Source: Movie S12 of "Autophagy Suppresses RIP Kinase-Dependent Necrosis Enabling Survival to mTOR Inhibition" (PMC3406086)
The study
The authors treat human renal cell carcinoma lines with drugs that inhibit mTOR, a kinase that promotes growth and restrains autophagy, and with drugs that block autophagy, singly and together, and test how the cells respond.

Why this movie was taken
It is one of 16 movies covering two cell lines (RCC4 and A498), each with and without the tumour suppressor VHL, under four conditions: normal medium, chloroquine (CQ), CCI-779, or both drugs. This one shows A498 cells with VHL re-expressed, in 40 µM CQ plus 40 µM CCI-779 (temsirolimus). CCI-779 inhibits mTOR; CQ blocks lysosomal degradation of autophagy products. It is a single greyscale transmitted-light field on an Olympus IX71 inverted microscope, with no fluorescent marker described. Images were taken every 10 min for 30 h (182 frames). The printed text appears to be stage coordinates, not a clock. No scale bar is visible, and the exact time of drug addition relative to the first frame is not stated.

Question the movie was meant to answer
How do A498 cells with VHL behave over time when exposed to both drugs together?

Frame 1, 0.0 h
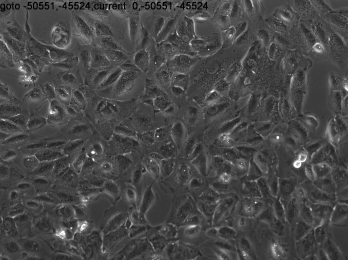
These A498 renal carcinoma cells, with VHL restored, form a nearly confluent, adherent epithelial-like sheet. VHL normally targets HIF-α for destruction, so its return should dampen the hypoxia programme typical of this cancer. mTORC1 drives protein synthesis and growth while holding autophagy back. CCI-779 should release that brake, so that more autophagosomes form, while CQ, a weak base trapped in acidic lysosomes, stops their cargo being degraded. The experiment asks whether cells can survive when growth signalling and lysosomal recycling fail together.

At the start most cells are alive and well attached: they lie flat, polygonal or spindle-shaped, pressed against neighbours, with only a few cell-free gaps. Several are very broad and thinly spread with granular cytoplasm, probably large polyploid or senescent-like cells, which are common in carcinoma lines. A few cells have rounded up and refract strongly. The joined bright pair right of centre could be daughters finishing division or two dying cells; only later frames can tell. Irregular bright clumps elsewhere look more like dead cells or debris, and one rounded cell in an upper gap holds large vacuole-like compartments. Phase-type contrast cannot identify autophagosomes or lysosomes, and because drug timing is unstated, this may not be an untreated baseline.

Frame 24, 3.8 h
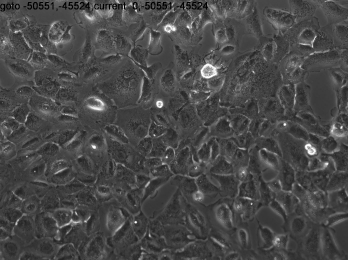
The sheet is still alive and motile, with no general collapse. Cells migrate and exchange neighbours, filling the lower-left gap while new gaps open in the upper sheet and at lower right. This remodelling needs working actomyosin and adhesion turnover, so neither drug has yet shut down basic cell mechanics. Local contraction could also open gaps.

Single cells, however, already give way abruptly. A spread cell near the centre shrinks to a small refractile sphere between 2.0 and 2.2 h, probably an early death. At lower right, a flat cell contracts into a bright spindle by 1.5 h, holds it for about an hour, then within 10 minutes becomes a flat, granular patch at 2.7 h; it may have respread or leaked. Between 3.1 and 3.3 h, a large cell beside the broad granular one collapses within one interval and rounds by 3.8 h, leaving thin retraction fibres; detachment towards death fits this better than mitosis, but is not proven.

The bright joined pair at right has stayed compact for almost four hours without respreading. Healthy daughters usually flatten sooner, so these are more likely dying or dead cells, although arrested division is possible.

Widespread new vacuoles are not evident, but a lysosomal block could still be building below this contrast's resolution.

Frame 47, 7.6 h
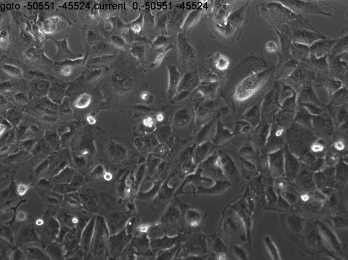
Cell death is now outpacing any replacement. Compact, refractile bodies have risen from a handful to a dozen or more, scattered singly through the sheet, so cells seem to reach their limit individually rather than as a spreading front. The large cell that rounded beside the giant granular one never divided: it kept ragged, beaded processes until about 5.3 h, then shrank into a lumpy sphere by 5.5 h. That favours death over the mitosis I left open. The pair at right also never respread.

Two cells that rounded at about 5 to 5.6 h, one in the upper gap and one at upper left, later turned dim and grainy, probably because their membranes became leaky and cytoplasm escaped. Apoptosis followed by secondary necrosis would fit, but so would primary necrosis.

The giant cell, mainly after 5.6 h, gathered its cytoplasm into a thick ridge while a thin skirt stayed attached, suggesting cortical contraction or partial loss of adhesion. Gaps widen above it, yet most neighbours remain spread and motile.

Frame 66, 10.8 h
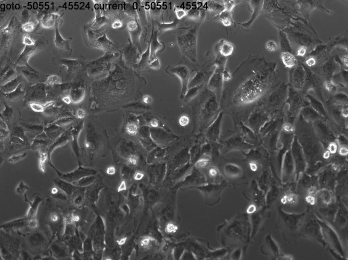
Death is accelerating, and the monolayer is losing its continuity. Refractile, shrunken bodies have roughly doubled since 7.6 h and still arise singly among spread cells. Their sequence is clearer now: the compact body at the left-centre gap's edge turned grainy by 8.1 h, and the blebbed cluster across that gap stayed compact until about 9.3 h, then became broader and grainy by 9.8 h. This supports shrinkage followed by membrane failure, as in apoptosis with secondary necrosis, though a permeability dye would be needed to confirm it.

Surviving cells pull apart too. Left of centre, neighbours narrowed from about 9.3 h and opened a rounded hole by 10.8 h, still bridged by thin strands. Retraction and lost neighbours, without clear replacement by division, probably explain the widening gaps.

The giant cell has not detached: its ridge has flattened and, mainly after 9.3 h, filled with refractile granules. These may be swollen lysosomes or stalled autophagic vacuoles, as CQ predicts, but lipid droplets or general degeneration could look similar.

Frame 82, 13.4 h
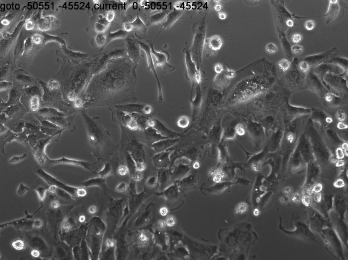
The dying cells continue through the same sequence, and the survivors now hold less of a sheet than a loose network. Beside the lower-right gap, a dead cell that was compact until about 11.6 h became broad and grainy by 11.8 h. One of a nearby pair made the same change between 12.3 and 12.6 h. This late step takes only about 10 to 20 minutes, consistent with abrupt membrane failure. Dead bodies also now cluster at lower right, so deaths are no longer all isolated; local stress or drifting debris could explain this.

Below the giant cell, one cell contracted at about 11.3 h and rounded by 11.8 h, beside a hole that neighbours have only partly bridged with thin strands. Survivors elsewhere narrow into spindles with long tails, probably as adhesions are lost, though some may still migrate.

The giant cell stays attached and granular. Near the lower-right gap, a cell shows rounded, pale compartments from about 12.3 h: possibly CQ-swollen lysosomes, or small intercellular gaps. I see no clear division.

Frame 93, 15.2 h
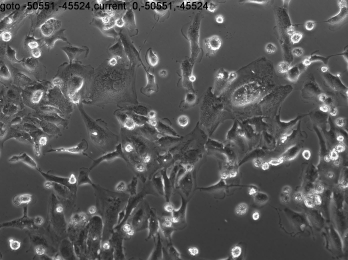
The remaining sheet is now failing mechanically in quick steps, because cells losing adhesion recoil and pull open the joins they held. Between about 13.4 and 14.1 h, cells bordering the lower-right gap contract away, one into a bright, ragged strip. Another rounds up by 14.6 h, and the gap above then widens until the two nearly merge. Tension in survivors probably speeds this tearing, so the collapse is not simply a count of dead cells. The pale compartments I noted there disappear as that border retracts, so their nature remains unsettled.

The broad cell at the bottom of this gap stays flat until 14.8 h, then collapses within one 10-minute interval, leaving a bright, contracted body by 14.9 h; good spreading did not protect it. Below the giant cell, one compact body turns dim and grainy between 13.4 and 13.6 h, again suggesting abrupt membrane failure.

The giant cell remains attached, but its granules now occupy a sharply bounded oval, perhaps through further central contraction.

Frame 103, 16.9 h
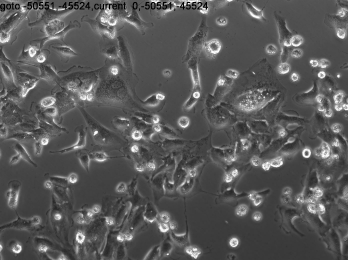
One of the last bridges across the upper-right gap now dies in a clear, apoptosis-like sequence. The stretched cells beside the giant cell draw into a taut, bright strand by 15.7 h, bead into blebbed lobes by 16.1 h, and separate into detached refractile pieces by 16.4 to 16.9 h. Actomyosin contraction probably drives this blebbing, and in other cells caspase-cleaved ROCK1 does so, but no caspase signal is available here.

Once that link is lost, the giant cell's pointed flank pulls back and its right-hand neighbours recoil, leaving open space between them from about 16.4 h. The giant cell itself remains spread and granular, so it is outlasting the cells around it.

The central cluster also pulls away from the lower-left group, and one cell below it stays joined only by a long, thin tether from 16.1 h. Spindle cells in the upper and left gaps still change shape and shift position, so survivors retain a working cytoskeleton. The compact body at the top turns dim and grainy by 16.4 h, again fitting late membrane failure.

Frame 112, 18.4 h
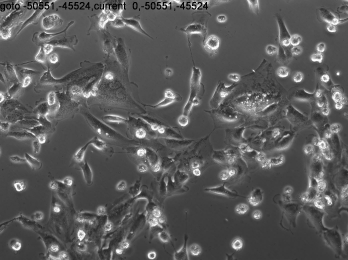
The survivors still have a working, contractile cytoskeleton, but they now use it with few neighbours to hold, so connections break while single cells keep moving. In the left-centre gap, three small spindle cells meet by 17.2 h. One withdraws its long tail by about 17.9 h, and they realign as a chain by 18.2 h, which needs active adhesion turnover.

Retraction elsewhere is abrupt. The long cell in the upper gap shortens sharply between 17.6 and 17.9 h, leaving a thin strand to the cell below. The tether beneath the central cluster comes free by about 17.9 h as that cluster draws in, probably under tension.

An isolated cell at lower left contracts, then becomes a bright, lobed body by 18.2 h, an apoptosis-like change. I see no clear division to offset such losses.

The giant cell's granules spread beyond their sharp oval from about 17.4 h, so the central contraction I suggested has at least partly relaxed; it remains attached.

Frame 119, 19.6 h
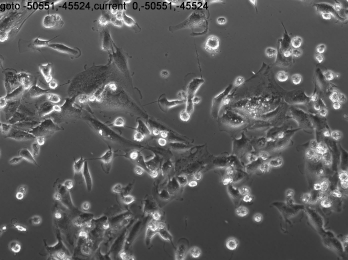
The sheet keeps breaking at its joins, but survivors can still respread and make new contacts. In the central cluster, cells tear apart by 18.9 h and a hole widens below them; a spindle beside them shortens between 18.9 and 19.2 h, then becomes compact and bright. The bridge toward the lower-left group also fails, one of its cells rounding up by 19.4 h. These losses fit adhesion failure under contractile pull, but rounding alone does not prove death.

Release does not doom every cell. The upper-gap cell loses its tether by about 19.2 h, then spreads a broad, flat lamella, probably actin-driven. The small tailed cell below migrates to its elongated neighbour, while the central cluster rejoins cells beneath the giant cell by 19.2 h.

The broad cell left of centre withdraws its flank process into a smooth, rounded margin. The giant cell stays spread and granular. I see no clear division.

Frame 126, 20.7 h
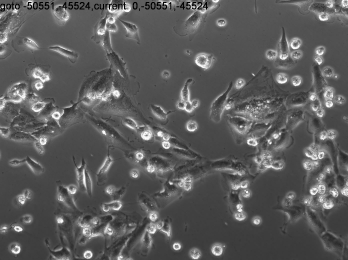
The survivors are still contracting, so joints between groups thin or snap while the freed cells reshape. The broad cell left of centre, whose flank I had seen withdraw, draws its grainy upper body inward. By about 20.2 to 20.6 h it is linked to the left-hand group by little more than a narrow strand. The central cluster likewise compacts into a thick, taut bar by 20.2 h, consistent with actomyosin tension on fewer adhesions.

Small spindle cells cope better. In the left-centre gap, the tether between the pair and their neighbour breaks between 19.9 and 20.2 h. One of the pair, compact at 19.9 h, then extends two forked processes, so brief rounding is reversible and not itself death. In the upper gap, the tailed cell separates from its elongated neighbour by 20.2 h, so that contact was transient.

Losses continue. Near the bottom, a flattened cell appears to become a small refractile sphere between 19.6 and 20.2 h, and a cell below the giant one turns compact by 20.6 h. The giant cell persists, and I see no clear division.

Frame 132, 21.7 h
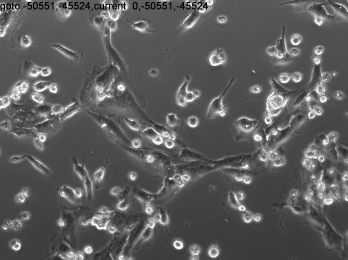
The giant cell finally loses its hold: after staying broad and granular through 21.5 h, it collapses within one 10-minute interval into a bright, lobed mass by 21.7 h. Its skirt lets go on the free side and the granular body recoils toward its right-hand neighbours, where attachment probably lasted longest. Such speed suggests stored actomyosin tension overcoming weakened adhesions. The lobed, granule-packed form argues against mitotic rounding, but rounding can reverse here, so death is likely rather than proven. Its granules gave no visible warning, so their part in this remains unknown.

A small cell under its lower edge had already rounded between 21.0 and 21.4 h, perhaps removing support. The tailed spindle and the broad cell that flanked it stay attached, now isolated.

Elsewhere, the upper left-hand group separates into compact, refractile bodies, mainly by 21.2 h. The central bar thins into a stretched cable still joined to the cluster below the collapsed cell, so survivors continue to bear tension. I see no clear division.

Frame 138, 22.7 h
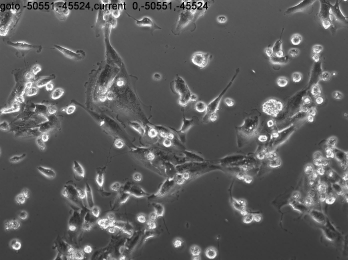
The giant cell's collapse now looks terminal. It draws in its last pointed edge by 21.9 h and becomes a compact, lobed, coarsely grainy ball that holds this form to 22.7 h. Failure to respread for nearly an hour makes death more likely, although its membrane integrity is unknown. With that load gone, the neighbour it recoiled toward lies flatter and broader by 22.2 h, and the isolated broad cell extends thin, ruffled lamellae. Both probably still drive actin assembly.

Rounding again proves reversible elsewhere: the compact, tethered cell at upper left respreads into a spindle between about 22.0 and 22.5 h. In contrast, the cell linking the left-hand group to the broad cell left of centre lets go and shortens into a bright body between 22.0 and 22.2 h. That broad cell's free margin retracts, leaving a fringe of probable retraction fibres. Lower-left spindles separate and shorten, while the central cable thickens, suggesting partial shortening under tension. I see no clear division.

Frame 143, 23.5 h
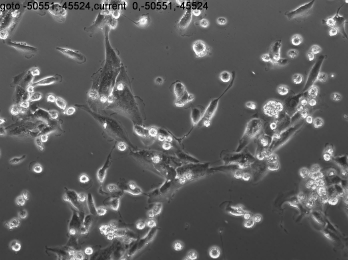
The survivors are losing spread area faster than they regain it, though some still reach out and find partners. Two lower-left spindles that had separated from their group round into bright spheres, one by 23.4 h and the other by 23.5 h, and the flat, tailed cell at the top becomes compact over that last interval. Such switches suggest sudden adhesion release, but rounding has reversed here before, so their death is unproven.

The isolated broad cell beside the giant cell's remains did not keep its lamellae: from about 23.2 h it gathers into a thicker teardrop whose tail reaches the cells at the cable's end. The tailed spindle and a small cell from the cluster below meet by about 23.0 h and form a chain, so directed movement and new contacts persist. The central cable holds through narrower processes, while the tether beneath it is lost by 22.9 h.

The giant cell's remains stay a coarse, lobed ball, strengthening the case for death. I see no clear division.

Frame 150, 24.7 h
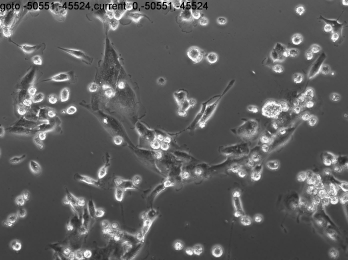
Rounding is again proving reversible: all three cells I left in doubt at 23.5 h recover. The two lower-left spheres re-extend into short spindles, one elongating by about 24.2 h and the other by about 24.5 h, and the compact cell at the top spreads again with thin tails. These cells can therefore still rebuild adhesions and drive actin protrusion, so their sudden rounding was not death.

The teardrop-shaped cell beside the giant cell's remains also recovers area. It lets its tail go by about 23.9 h, then flattens with pointed lamellae. The small cell climbs along its tailed partner, lying beside it by 24.2 h and reaching farther up by 24.7 h, probably using it as a guide.

Losses continue: an upper-right spindle rounds up between 23.9 and 24.2 h, and the elongated cell above the right-hand cluster shortens and separates from it. The giant cell's remains never respread, so death still fits. I see no clear division.

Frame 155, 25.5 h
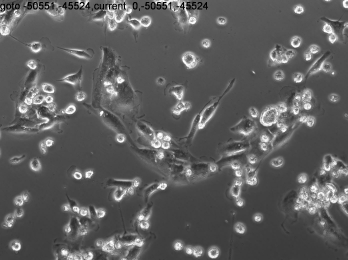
The survivors keep exchanging anchorage for spread area. The broad cell left of centre loses its taut upper link and, by 25.4 to 25.5 h, its pointed tip has become a blunt margin. It also lets go of its lower right-hand neighbour by about 25.0 h and flattens sideways along its left edge, so released tension probably goes into actin-driven spreading. Cells in the central cable likewise broaden where they had been thin, while the arm beneath them breaks away.

Smaller cells fare unevenly. Two touching spindles at lower left shorten together between 25.0 and 25.2 h and become small bright bodies by 25.5 h. One is a cell that had rounded at 23.4 h and then respread; its recovery lasted less than an hour, so respreading does not guarantee survival, although death remains unproven. By contrast, one spindle in the left gap extends new corners, and the stretched cell below the cable shortens and draws up to the cells above.

The giant cell's remains change from a coarse, lobed ball to a smoother-rimmed one with a dimmer interior, mainly after 25.2 h. Swelling as membrane control fails could explain this, strengthening the case for death. I see no clear division.

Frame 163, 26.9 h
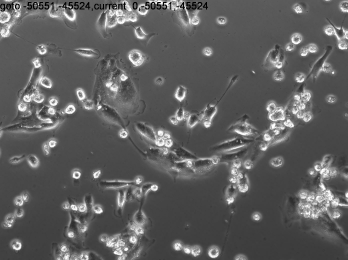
The survivors keep trading anchorage for shape as more attachments fail. The chained tailed cells lose their foothold on the cable between 26.4 and 26.7 h and recoil into compact bodies, the upper one trailing a thin tail, consistent with stored contractile tension. In the left gap, the spindle that had grown new corners rounds up by 26.0 h and has not respread. A rounded body in the upper gap shifts rapidly after 26.4 h, probably drifting after detachment.

Recovery has not ended: at the top, a rounded cell re-extends a tail from about 26.2 h, while spindles beside the right-hand group lengthen and touch it by 26.9 h. The broad cell left of centre pulls in its upper tip but keeps a flat, ruffled margin.

The giant cell's swollen remains shrink abruptly between 25.7 and 26.0 h into a bright, angular mass. Rupture and deflation would fit, although the persisting brightness leaves contraction possible. The two lower-left bodies stay compact, making death likelier. I see no clear division.

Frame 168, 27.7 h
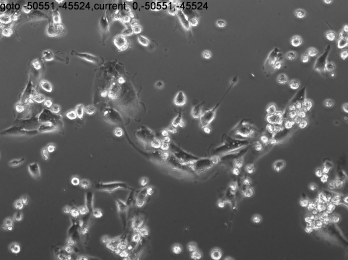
The remaining cells are still splitting into islands, but several recover spread area after losing a neighbour. The flat cell beneath the lower-right clump of compact bodies withdraws its broad left skirt between 27.0 and 27.2 h, suggesting abrupt adhesion release under actomyosin tension. The long cell above the right-hand cluster likewise shortens by 27.2 h into a triangular form, leaving only a thin strand.

At the cable's left end, by contrast, a thick oval cell flattens by about 27.3 h and gains a ruffled margin. The upper-left spindle loses its trailing thread, then pushes out a new, blunt process from about 27.5 h while its other end reaches the broad cell. That broad cell keeps changing its ruffles, so actin assembly, and the ATP it requires, probably persist in it despite its coarse granules.

The detached upper-gap body reaches the top group without spreading, which fits passive drift. I see no clear division.

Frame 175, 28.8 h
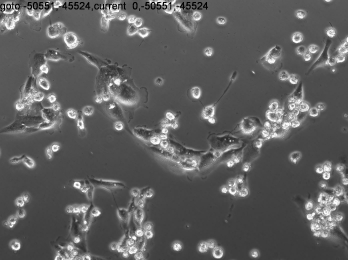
The remaining adherent cells keep contracting and respreading, but no intact sheet is re-forming. The broad cell left of centre gathers its grainy body into a thick, bright-rimmed oval, mainly between 28.2 and 28.5 h, while ruffles still move at its outer margin. Its cortex is probably contracting while peripheral actin assembly continues; the giant cell persisted for hours after a similar change, so this need not mean imminent death.

At the cable's left end, the cell I saw ruffling becomes smooth and pointed by about 28.0 h, so that recovery was brief. Near its right end, one cell thickens into a dome while its neighbour broadens. A small flat cell beside the tailed one rounds by 28.2 h, whereas the upper-left spindle stays spread and a rounded cell near it flattens.

The large, round upper-gap body moves left quickly after 28.2 h without spreading, again fitting passive drift. I see no clear division.

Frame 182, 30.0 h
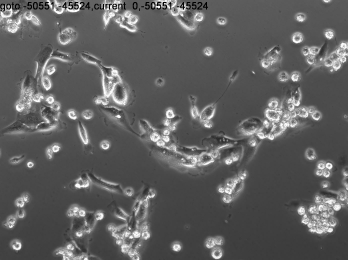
The broad cell left of centre now gives up most of its spread area, only about an hour after the central gathering I noted, much sooner than the giant cell did. Between 29.3 and 29.5 h, a single interval, its grainy body contracts into a taut, bright-edged strip beside a thick oval, probably as actomyosin pull exceeds its adhesions. A ruffled margin persists on the free side, shrinking by 30.0 h, so it is probably not yet dead. The cell below parts from it by 29.8 h but stays spread and linked to the cable.

Recovery continues elsewhere: the rounded cell beside the tailed one re-extends by 29.2 h, and the tailed cell's own compact body elongates by 29.5 h. The dome near the cable's right end flattens too. At lower right, flat processes beneath the dead clump withdraw.

After 30 h, a near-confluent sheet has become scattered islands among rounded bodies, with roughly half the field bare. The companion fields put this down mainly to the combination: CQ alone leaves a crowded but gapped layer with many rounded cells, and CCI-779 alone leaves the sheet closed. A minority stay motile here, and I see no clear division.

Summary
VHL-restored A498 cells begin as a nearly confluent, motile sheet held by adhesions under actomyosin tension. CCI-779 should stop mTOR-driven growth and release autophagy, while CQ should block lysosomal clearance. Neither action is visible here. By 3.8 h the sheet still remodels, but gaps appear and a few cells have already collapsed abruptly. By 7.6 h scattered cells have shrunk into refractile bodies, and some later turn grainy within 10 to 20 minutes, consistent with membrane failure. Death accelerates by 10.8 h. Around 13.4 to 16.9 h the sheet tears as cells round, recoil and break shared bridges, one strand blebbing in an apoptosis-like way. By 20.7 h islands joined by narrow strands, and single cells, remain among many rounded bodies. A giant granular cell outlasts its neighbours, then collapses between about 21.5 and 21.7 h and never respreads. From 22 h some rounded cells recover, not always for long. At 30.0 h roughly half the field is bare; a minority of cells remain attached, some still moving or respreading, with no clear division seen.

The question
Largely answered for behaviour. Under both drugs, the population loses its monolayer through progressive rounding, probable death and detachment, without visible replacement by division, but some cells survive to 30 h. The contrast between 0.0 and 15.2 h shows this most clearly, 20.7 h shows the break into islands, and 25.5 and 30.0 h show the persisting attached cells. The companion fields of the same cells support a combined effect: untreated cells stay confluent with many clear divisions, CCI-779 alone leaves the sheet closed, and CQ alone leaves a crowded layer with gaps and many rounded cells. Some divisions are seen with either drug alone. A498 cells without VHL break up similarly under both drugs, so VHL gives no obvious protection. Each condition is one field, so synergy is not measured here. Nor does the movie show autophagy or the mode of death: the combination in renal carcinoma has been reported to cause RIP-kinase-dependent necroptosis, whereas hydroxychloroquine with CCI-779 killed melanoma cells by apoptosis [PMC3559441]. Flux markers, viability dyes, and caspase and RIP-kinase inhibitors are needed.

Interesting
1. Rounding can be reversible, but recovery may be brief. Two lower-left cells rounded by about 23.5 h and re-extended by 24.5 h; one rounded again by 25.5 h and was still compact at 28 h. This could be transient adhesion loss, sublethal stress or a slow path to death. I am confident of the shape changes, not of their cause. Track single cells with a permeability dye, a caspase reporter and paxillin-GFP; test a ROCK inhibitor.

2. The giant cell resisted until 21.5 h, then failed within about one frame interval. Large size or polyploidy might delay death, or strong adhesion might mask damage; yet two other broad cells collapsed just as abruptly by 3.3 and 14.9 h, so size alone does not protect. Confidence is high for the timing, low for the reason. Measure DNA content and survival across many cells, with LysoTracker and LC3 reporters to identify its granules.

3. Refractile bodies gather on islands, especially at lower right, already by 20.7 h and still at 30.0 h. Sticky corpses, contraction of the underlying cells or local death could explain this. Confidence is moderate for clustering, low for mechanism. Track nuclei, stain annexin V, and add labelled dead cells to survivors.

